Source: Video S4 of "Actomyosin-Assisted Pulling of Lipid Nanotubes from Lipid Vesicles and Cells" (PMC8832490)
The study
The authors build a cell-free motor system. Heavy meromyosin (a truncated muscle myosin) coats the substrate and moves actin filaments when ATP is present. Biotinylated filaments are linked by streptavidin to biotinylated lipids in the outer membrane of giant unilamellar vesicles (GUVs), and the authors test what the moving filaments do to the membrane. HMM and actin come from rabbit skeletal muscle.

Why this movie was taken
To follow the membrane over time in the GUV assay; no living cells are present. The title card calls it a time series of lipid nanotube dynamics after pulling from GUVs, so filming starts after tubes have formed. Green is probably the membrane dye (DOPE-488 in the matching figure), imaged by confocal microscopy, probably at the substrate plane. Actin is not shown in a separate colour. Whether filaments were random or aligned, and the exact biotin-lipid content, are not stated for this movie. Single panel; opening title card, then a clock, probably min:s, reading 09:45 at the end. Scale bar 50 µm.

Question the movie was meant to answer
Do the lipid nanotubes and GUVs change in shape, position or connections over time, and if so how?

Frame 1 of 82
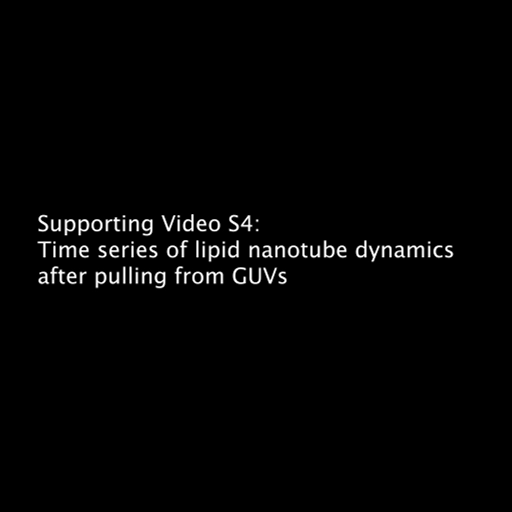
The system is a stripped-down version of motor-driven membrane shaping, built from rabbit muscle proteins and synthetic vesicles. Heavy meromyosin, which keeps the two myosin heads but lacks the tail region needed to assemble thick filaments, is fixed to the substrate. Its heads hydrolyse ATP and push actin filaments along the surface, each filament gliding with its pointed end leading. Streptavidin joins biotin on the filaments to biotinylated lipids in the GUV membrane, so a gliding filament can drag on the bilayer. Because a fluid bilayer resists bending and stretching, a local pull strong enough to overcome tension and bending stiffness draws out a narrow tube, fed by lipid flowing from the vesicle. In other work, a held tube keeps pulling back with a force set by tension and stiffness, so it retracts if its anchors fail, and it can slide sideways, merge or branch when anchors move.

The movie asks what becomes of such tubes once made: whether they extend, retract, reconnect or stay pinned. No membrane is visible yet. The title card says only that the tubes have already been pulled from GUVs, so their initiation will probably not be seen, and with actin unlabelled here, motor action must be inferred from membrane movement.

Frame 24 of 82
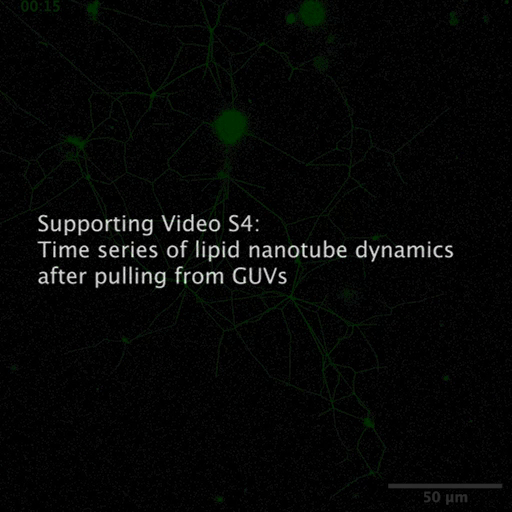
The membrane has already been drawn into a branched network at about 00:15, so motor-driven pulling has done much of its work before filming began. Thin tubes run for tens of micrometres around a rounded GUV roughly 14 µm across, far beyond its own outline, so a large amount of lipid must have been moved out of the vesicles. Under tension, a free tube between two supports would straighten. Many of these instead bend sharply, meet at three-way junctions or end in open substrate, which suggests they are held along their length, probably by biotin–streptavidin links to actin filaments bound to HMM. Several tubes converge on brighter knots, which could be small lipid reservoirs, remnants of drained vesicles, or tube bundles.

The filled GUV disc probably reflects membrane near the substrate, or out-of-focus lipid. This is the first view of the network, still dimmed by the title fade, so it gives a starting architecture but no evidence yet of extension, retraction or reconnection.

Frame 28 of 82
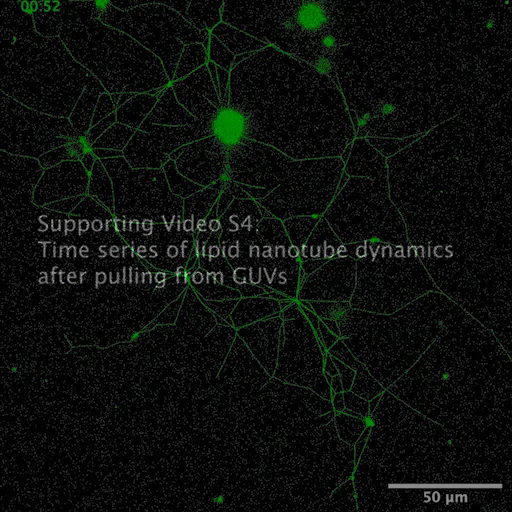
The network is still being pulled and rearranged, with loss as well as growth. Between 00:15 and 00:45, a branch that ended blindly on the side away from the dense hubs extends about 50 µm to a junction with another tube, and membrane runs on past that junction by 00:52. This implies an average advance above 1 µm/s, if it is one growing branch, which is plausible for HMM-driven gliding. A neighbouring outer branch nearly reaches the edge of the field by 00:37, then draws back more than 20 µm by 00:45, probably by recoil. The title fade could exaggerate how new the faintest tubes look, but a brightening field cannot explain that loss.

Separate lipid bodies move too. A pair of small vesicles, apparently the same pair throughout, travels roughly 45 µm to the outer arc between 00:22 and 00:45 (about 2 µm/s) and then stays there. No visible tube pulls it, so filaments bound to the vesicles may carry it, although fluid flow is not excluded.

Existing connections also move. A junction near the GUV shifts roughly 8 µm toward its neighbour, and the small loop at the network's far end narrows almost to a single line, probably as its sides slide together. The main GUV barely moves, so it may serve as a stationary lipid source, although slack from other tubes could also feed growth.

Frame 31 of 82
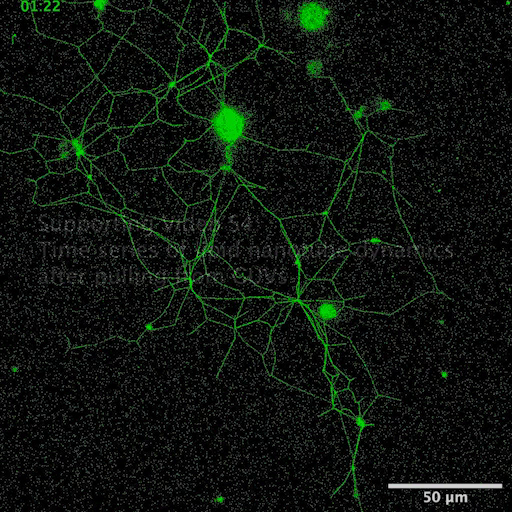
Tube growth and tube collapse run side by side in the network, and collapse is much faster. Near the far hub, one free branch lengthens by nearly 30 µm in about 23 s, roughly 1.3 µm/s, a steady pace that fits HMM-driven filaments pulling its tip. By 01:22 it has shrunk to a stub, losing about 50 µm within 7 s. The long run of membrane past the outer junction, seen earlier, had likewise vanished by 01:07. Such abrupt loss suggests that the tip's link to actin, or the filament's hold on HMM, failed, letting membrane tension pull the tube back. Severing or loss of focus is possible, but the stubs left at junctions favour recoil to the next anchor.

Surviving junctions shift and some strands draw together, so mobile anchors still hold much of the web. A vesicle beside the lower hub sharpens abruptly, probably pulled toward the focal plane, since one retracted tube would likely add little membrane.

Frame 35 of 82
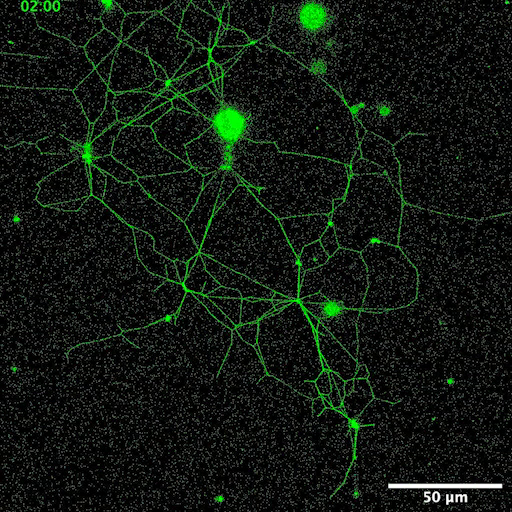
The network is both coarsening and still growing, as expected if membrane tension shortens tubes wherever anchors give way while HMM-driven actin keeps pulling elsewhere. Beside the GUV-rich hub opposite the outer arc, several small meshes open into fewer, larger ones, and a separate knot slides into the hub and joins it. Merging junctions reduces tube length, so lost anchorage probably lets stored membrane energy relax, although moving filaments could also carry the knot. Below, a bright node jumps about 9 µm toward its hub between 01:45 and 01:52, and its kinked tube is nearly straight by 02:00.

Growth continues on the outer side: a short branch lengthens from roughly 10 to 33 µm by 01:45 and about 45 µm by 01:52, then reaches the edge of the field by 02:00, a fairly steady 1–2 µm/s. Meanwhile the outer arc draws inward and meets a vesicle-bearing branch; overlap cannot be distinguished from fusion. The main GUV shows no clear change, so recycled tube lipid may feed some of this growth.

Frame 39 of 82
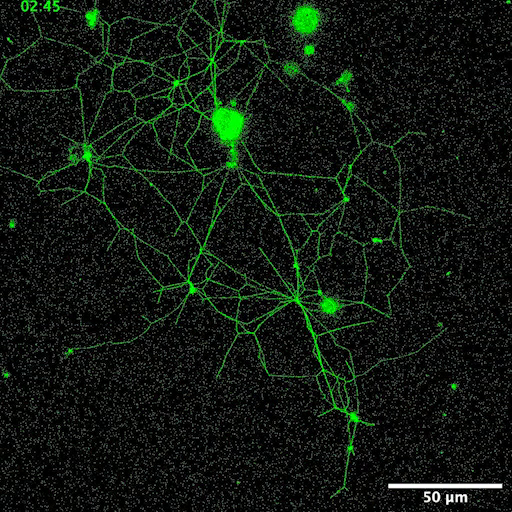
The network keeps remodelling without a net collapse, because new tubes form about as readily as others relax. From the lower bundle, a branch grows into open substrate, its tip advancing about 16 µm between 02:15 and 02:30 (roughly 1 µm/s). The tip then nearly stalls, perhaps because membrane tension balances actin's pull or the filament meets poor HMM footing. Two straight branches of about 25 µm appear near the central hub between 02:30 and 02:45. If newly drawn, they grew at nearly 2 µm/s or faster, although strands freed elsewhere could have swung into place.

Relaxation runs alongside. The bright node beside the lower-left hub moves about 13 µm to it within about 8 s, the small meshes of the bundle narrow into nearly parallel strands, and the rounded outer loop becomes angular and draws inward. That suggests tension removes slack between the few anchors still holding.

A free lipid bead joins the network. It lies beside the branch from the lower-left hub at 02:15 and 02:22, sits on that branch at 02:30, then moves about 13 µm outward to its tip by 02:45. Tubes can therefore carry membrane picked up from outside, by filament pulling or lipid flow; contact cannot be told from fusion. Two small membrane bodies also appear at the margin of the main GUV by 02:45.

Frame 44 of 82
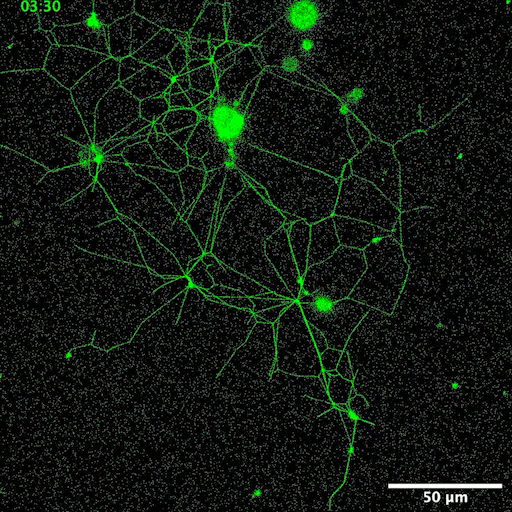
The network keeps trading tubes at roughly steady size, and it now gains connections as well as losing them. The free branch rooted at the central hub appears to meet a strand of the tube running toward the GUV between 03:15 and 03:22. A closed mesh results and is still there at 03:30. Actin may have carried the branch tip to its neighbour, or a loosened strand may have slid across; fusion cannot be told from contact.

Tension acts elsewhere. The long branch that had stalled off the lower bundle is lost by 02:52, within about 8 s, consistent with recoil after its anchor failed. The kinked tube linking the GUV region to the outer arc becomes nearly straight by 03:15, probably because a side junction slid or let go.

Growth resumes late: the upper outer branch gains about 25 µm, mostly after 03:15, and the tip of a new branch from the lower-left hub advances about 20 µm between 03:22 and 03:30 (about 2.5 µm/s). Unloaded filaments on rabbit HMM can exceed 9 µm/s near 28 °C (PMC6494787), so even this fast tube leaves room for HMM-driven pulling against membrane load. The main GUV shows no clear shrinkage, so recycled tube lipid remains a plausible supply.

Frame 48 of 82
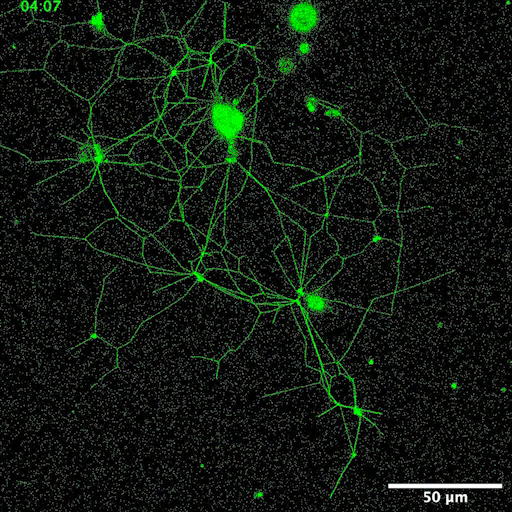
Membrane cargo shifts along the network as tubes are pulled and released. Between 03:37 and 03:52 the vesicle pair on the outer arc moves about 13 µm toward the GUV hub, probably because an outward anchor gave way and membrane tension pulled it in. By 04:07 the strand from the vesicle pair to the hub is no longer visible, through detachment, scission or defocus.

Over the same 15 s, the bead at the end of the lower-left branch comes inward about 18 µm, but the tube beyond it still reaches almost to the bead's old position. The bead therefore probably slid along a tube that stayed anchored, by lipid flow or actin carriage. It stops at the base of a side branch already present at 03:30. That branch lengthens from roughly 15 to 34 µm by 04:07 (about 1.2 µm/s), suggesting that actin is still bound and HMM still active there.

From the tail, another branch gains roughly 40 µm by 03:52 (nearly 2 µm/s), passes the outer arc without stopping, then stalls, so meeting another tube need not end growth. Meanwhile, paired tubes between GUV and central hub narrow into one brighter line, probably zipped together to save length, though bundling by actin is possible. The main GUV stays the same.

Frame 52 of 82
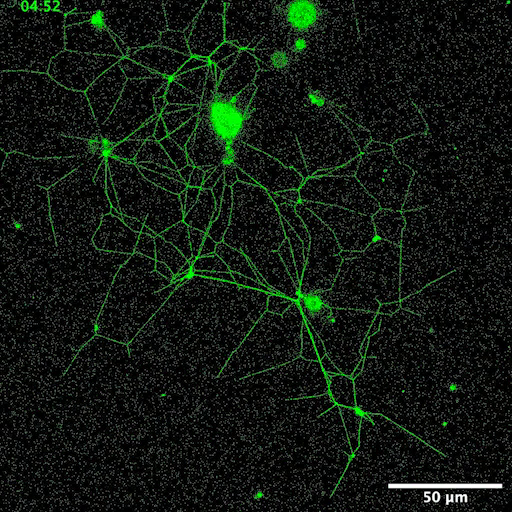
The network is spending slack as it grows: where anchors let go, tension straightens and gathers tubes, while HMM-driven actin probably draws out new ones. The loose strands between the lower-left and central hubs close into one bright, straight line by 04:30, and the forked branch below loses one arm and straightens by 04:22. Its other tip stays put, so that end still holds against tension. The vesicle pair on the outer arc closes into a compact cluster by 04:22.

The branch from the lower-left bead grows about 40 µm by 04:37 (1.3 µm/s), crossing other tubes, then shortens by roughly 15 µm. A tail branch gains almost 30 µm by 04:52. A branch that overlapped the GUV-to-central-hub tube now meets it at a bent junction, suggesting a load-bearing link, though fusion remains unproven. Near the tail, a free vesicle with no visible tube moves about 40 µm between 04:07 and 04:30 (1.5–2 µm/s), then almost stops. Filaments may carry it, but flow followed by attachment is also possible.

Beside the leftmost hub, two outer strands now end short of it yet remain extended. Scission with surviving anchors could explain this, but so could defocus. The main GUV is unchanged.

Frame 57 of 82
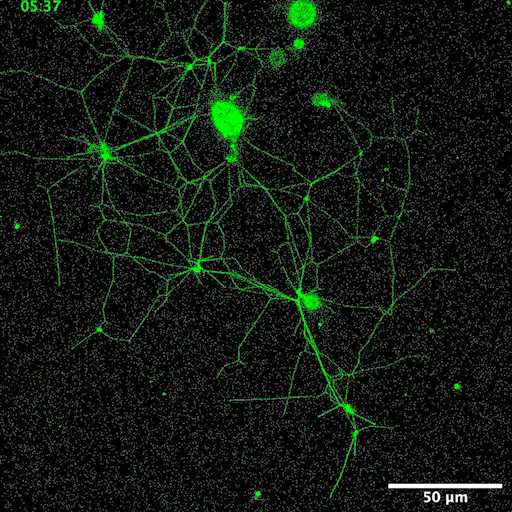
The network is redistributing its load: one tube yields and its neighbours take up new paths. Between 05:15 and 05:30 the knot above the GUV jumps about 8 µm away from the leftmost hub. The bright tube that joined them is replaced by a thick, straight line from that hub toward the GUV, probably because an anchor slipped and tension drew strands together. The tail bead also moves about 8 µm inward.

The long tail branch shortens over about 15 s, slower than earlier recoils, perhaps because several actin links fail in turn. Elsewhere, a lateral tail branch gains about 25 µm by 05:30, then stalls, and a new strand reaches the outer left strand by 05:37.

The lower-left-to-central-hub line splays into several strands by 05:37, so at least some were bundled, not fused. One outer left strand again looks continuous with its hub, and the other keeps lengthening, making scission less likely than defocus. The GUV is unchanged.

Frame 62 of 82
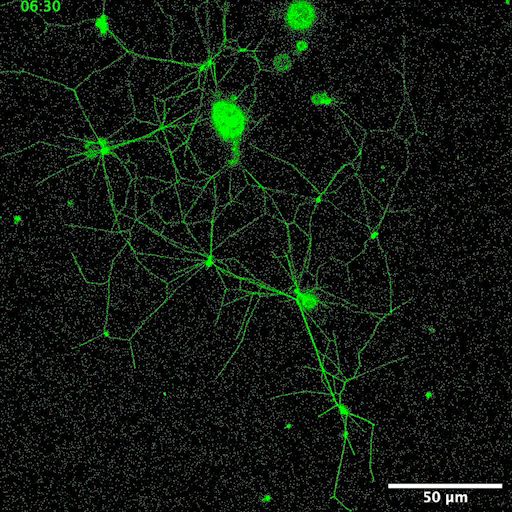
Membrane tension is gathering neighbouring junctions together while HMM-driven actin probably keeps drawing new tubes from the edge. The lower-left hub creeps about 6 µm inward. By 06:00 a bright bend between the GUV and outer arc merges with its adjacent node, and by 06:30 the two knots above the GUV nearly meet, with a straighter, brighter tube behind them. Sliding or zippering would shorten total tube length in this way, though bundling by actin could help.

The outer left strand comes apart in its middle. By 05:45 the stretch beyond its bend is missing, while a stub still reaches the leftmost hub and the distal piece stays extended where it crosses a newer strand. That piece is gone by 06:00 and the hub stub remains, so scission, or release at the bend with the far piece held by the crossing tube, looks plausible. By contrast, the lateral tail tube keeps almost its full length through 06:15 although its inner end shifts to another junction, so its outer anchors still hold. Another tail branch turns sharply and gains about 24 µm between 06:00 and 06:15 (1.6 µm/s), then stalls.

On the outer arc, one branch shortens gradually while another lengthens by roughly 25 µm. The main GUV shows no shrinkage.

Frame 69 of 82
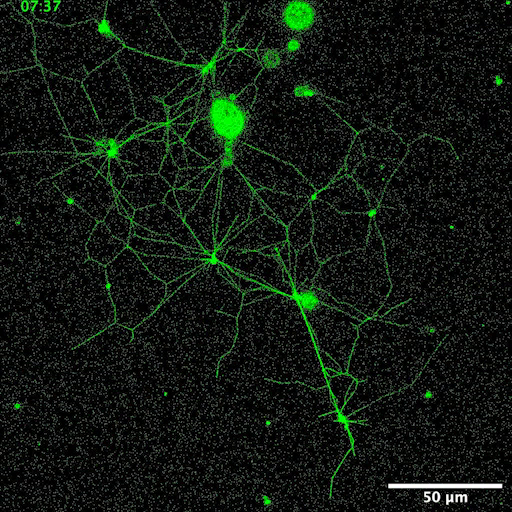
Lipid is being moved along tubes as well as through tube growth and recoil. Between 06:52 and 07:15, the lower-left bead shifts about 20 µm inward, yet the outer tubes remain extended. It therefore probably slid along a tube still held at its far side, by lipid flow or actin carriage.

The bright line from the GUV into the lower-left hub opens progressively: its strands join short of the hub at 06:30, but by 07:37 two nearly parallel strands, about 2 µm apart, reach almost to it. At least part of the line was probably two bundled tubes rather than one fused tube. On the outer arc, the bright node jumps about 10 µm away from the tail between 07:15 and 07:22, as expected if a tail-side anchor slips.

HMM-driven pulling probably continues at the edge. From the outer arc, a branch reaches more than 40 µm by 06:52 in about 15 s (nearly 3 µm/s), then shortens and is lost by 07:22. At the tail, a branch gains roughly 20 µm between 06:52 and 07:07 (1.4 µm/s) and passes a stationary vesicle; by 07:37 its outer half lies some 40 µm to the side, toward the outer arc, probably because actin carried it laterally, unless a second tube replaced it. The sharply turned tail branch shortens gradually and is lost. The main GUV shows no clear shrinkage.

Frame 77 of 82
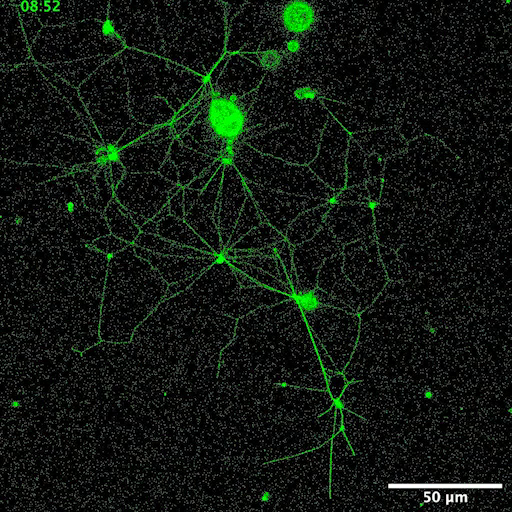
HMM-driven actin can probably move separate lipid bodies as well as draw tubes. Between 07:37 and 08:07 a small isolated vesicle travels about 18 µm (0.6 µm/s) to the lateral tail branch and then stays at its end. No visible tube pulled it and its nearest neighbours barely moved, so carriage by bound filaments is more likely than drift; contact cannot be told from fusion.

Tension meanwhile removes bends. The tail's kinked end becomes a straight line from its knot by 08:45 with its tip in place, so intermediate anchors let go while the outermost held. The knot creeps roughly 7 µm inward, and the long outer tail branch is lost. Beside the GUV, the upper knot shifts about 5 µm and loose meshes gather into straighter, brighter strands, consistent with zippering or bundling.

A new tail branch reaches about 35 µm by 08:07 (at least 1.6 µm/s), shortens by 08:22 and is lost by 08:30. A second tube grows from the kink over the same period, to about 25 µm by 08:30, so pulling persists beside retraction. As the kink straightens, a branch is found nearer the knot by 08:45; it is probably the second tube, its base having slid up the tail. The main GUV shows no shrinkage.

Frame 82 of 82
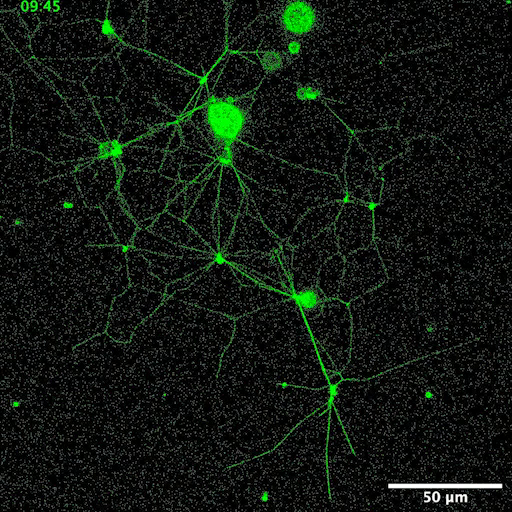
At the end of the recording the network is still being pulled and relaxed, so HMM and ATP are probably still active. The tail shows the exchange best. Its distal node joins the main knot by 09:15 as the attached branch straightens and its tip advances about 26 µm in 15 s (1.7 µm/s). By 09:22 that tube bends sideways, and a side tube grows from the bend to roughly 25 µm by 09:30, suggesting that actin linked mid-tube can pull laterally. By 09:45 the side tube is gone, the bend has softened and the main tip has drawn back about 15 µm, as expected if tension recovered that membrane. On the tail's other side, a new branch reaches about 60 µm, most of it gained in the last 15 s (well over 2 µm/s).

The tube between the GUV and outer arc loses its side strand and straightens, while its node shifts 6 µm toward its neighbour. Through nearly ten minutes the tubes turn over around a main GUV that largely holds its place. It does not shrink in this plane; its outline, and that of a second GUV, instead ends about a third larger than near the start. Settling, spreading or a focus change could do this, so the outline cannot show how much lipid the vesicles gave up or recovered.

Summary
HMM on the substrate hydrolyses ATP and glides actin filaments, which pull GUV membrane into tubes through biotin–streptavidin links, while membrane tension opposes them. Actin is unlabelled, so its action here is inferred. The branched network already existed at 00:15. Tubes then lengthened at about 1–3 µm/s, plausible for HMM-driven gliding under load, while others disappeared, one losing about 50 µm within 7 s by 01:22. Branches grew, crossed neighbours and formed apparent connections, as junctions slid, and beads and vesicles moved with or without a visible tube.

Over the whole recording the web coarsened. Between 01:22 and 09:45 the fine meshes between the central hub and tail gave way mainly to one bright line. The leftmost hub, lower-left hub and tail knot each moved inward by roughly 15–20 µm. The main GUV moved only a few micrometres and did not shrink in this plane, so recycled tube lipid may feed growth. Tubes were still extending and retracting at 09:45, so HMM and ATP probably remained active.

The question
Yes, the membrane changes throughout. Tubes extend, retract, bend, straighten and gather together; junctions slide and merge; small vesicles and beads travel; the main GUV largely holds its place. Frames 28 and 31 show growth and abrupt loss, frames 44 and 48 changing connections and moving vesicles, and frames 62 and 82 coarsening with continued turnover.

The movie answers clearly that shape and position change, and partly how. Tube contacts cannot be told from fusion, nor loss of a tube always from defocus. The outlines of two GUVs widen by about a third, which may reflect settling, spreading or focus, so one plane cannot measure their lipid balance. Without labelled actin or a no-ATP comparison, motor pulling and anchor failure remain inferences. Initial tube formation is not shown.

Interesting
1. Outer hubs move inward as strands gather into brighter lines. Tension, with slipping anchors, may contract the network, or actin may bundle tubes. The movement is clear; the cause is uncertain. Image labelled actin with membrane, and vary GUV tension or biotin-lipid content.

2. Some tubes vanish within one 7–8 s interval, whereas others shorten over 15 s or more. Fast loss may follow failure of the last anchor, and slow loss sequential release of several. I am moderately confident of the difference, less of the explanation. Faster imaging of both labels, with laser cutting of single tubes, would test it.

3. A bead slid about 20 µm inward along still-extended tubes twice (03:37–03:52 and 06:52–07:15). Separate vesicles also travelled without a visible tube: a pair about 45 µm (00:22–00:45), one about 40 µm (04:07–04:30) and one about 18 µm (07:37–08:07). Lipid flow or actin carriage could explain these; I am fairly sure of the movements only, and of vesicle identity less when steps are long. Photobleaching marks on tubes and ATP removal could separate flow, carriage and drift.

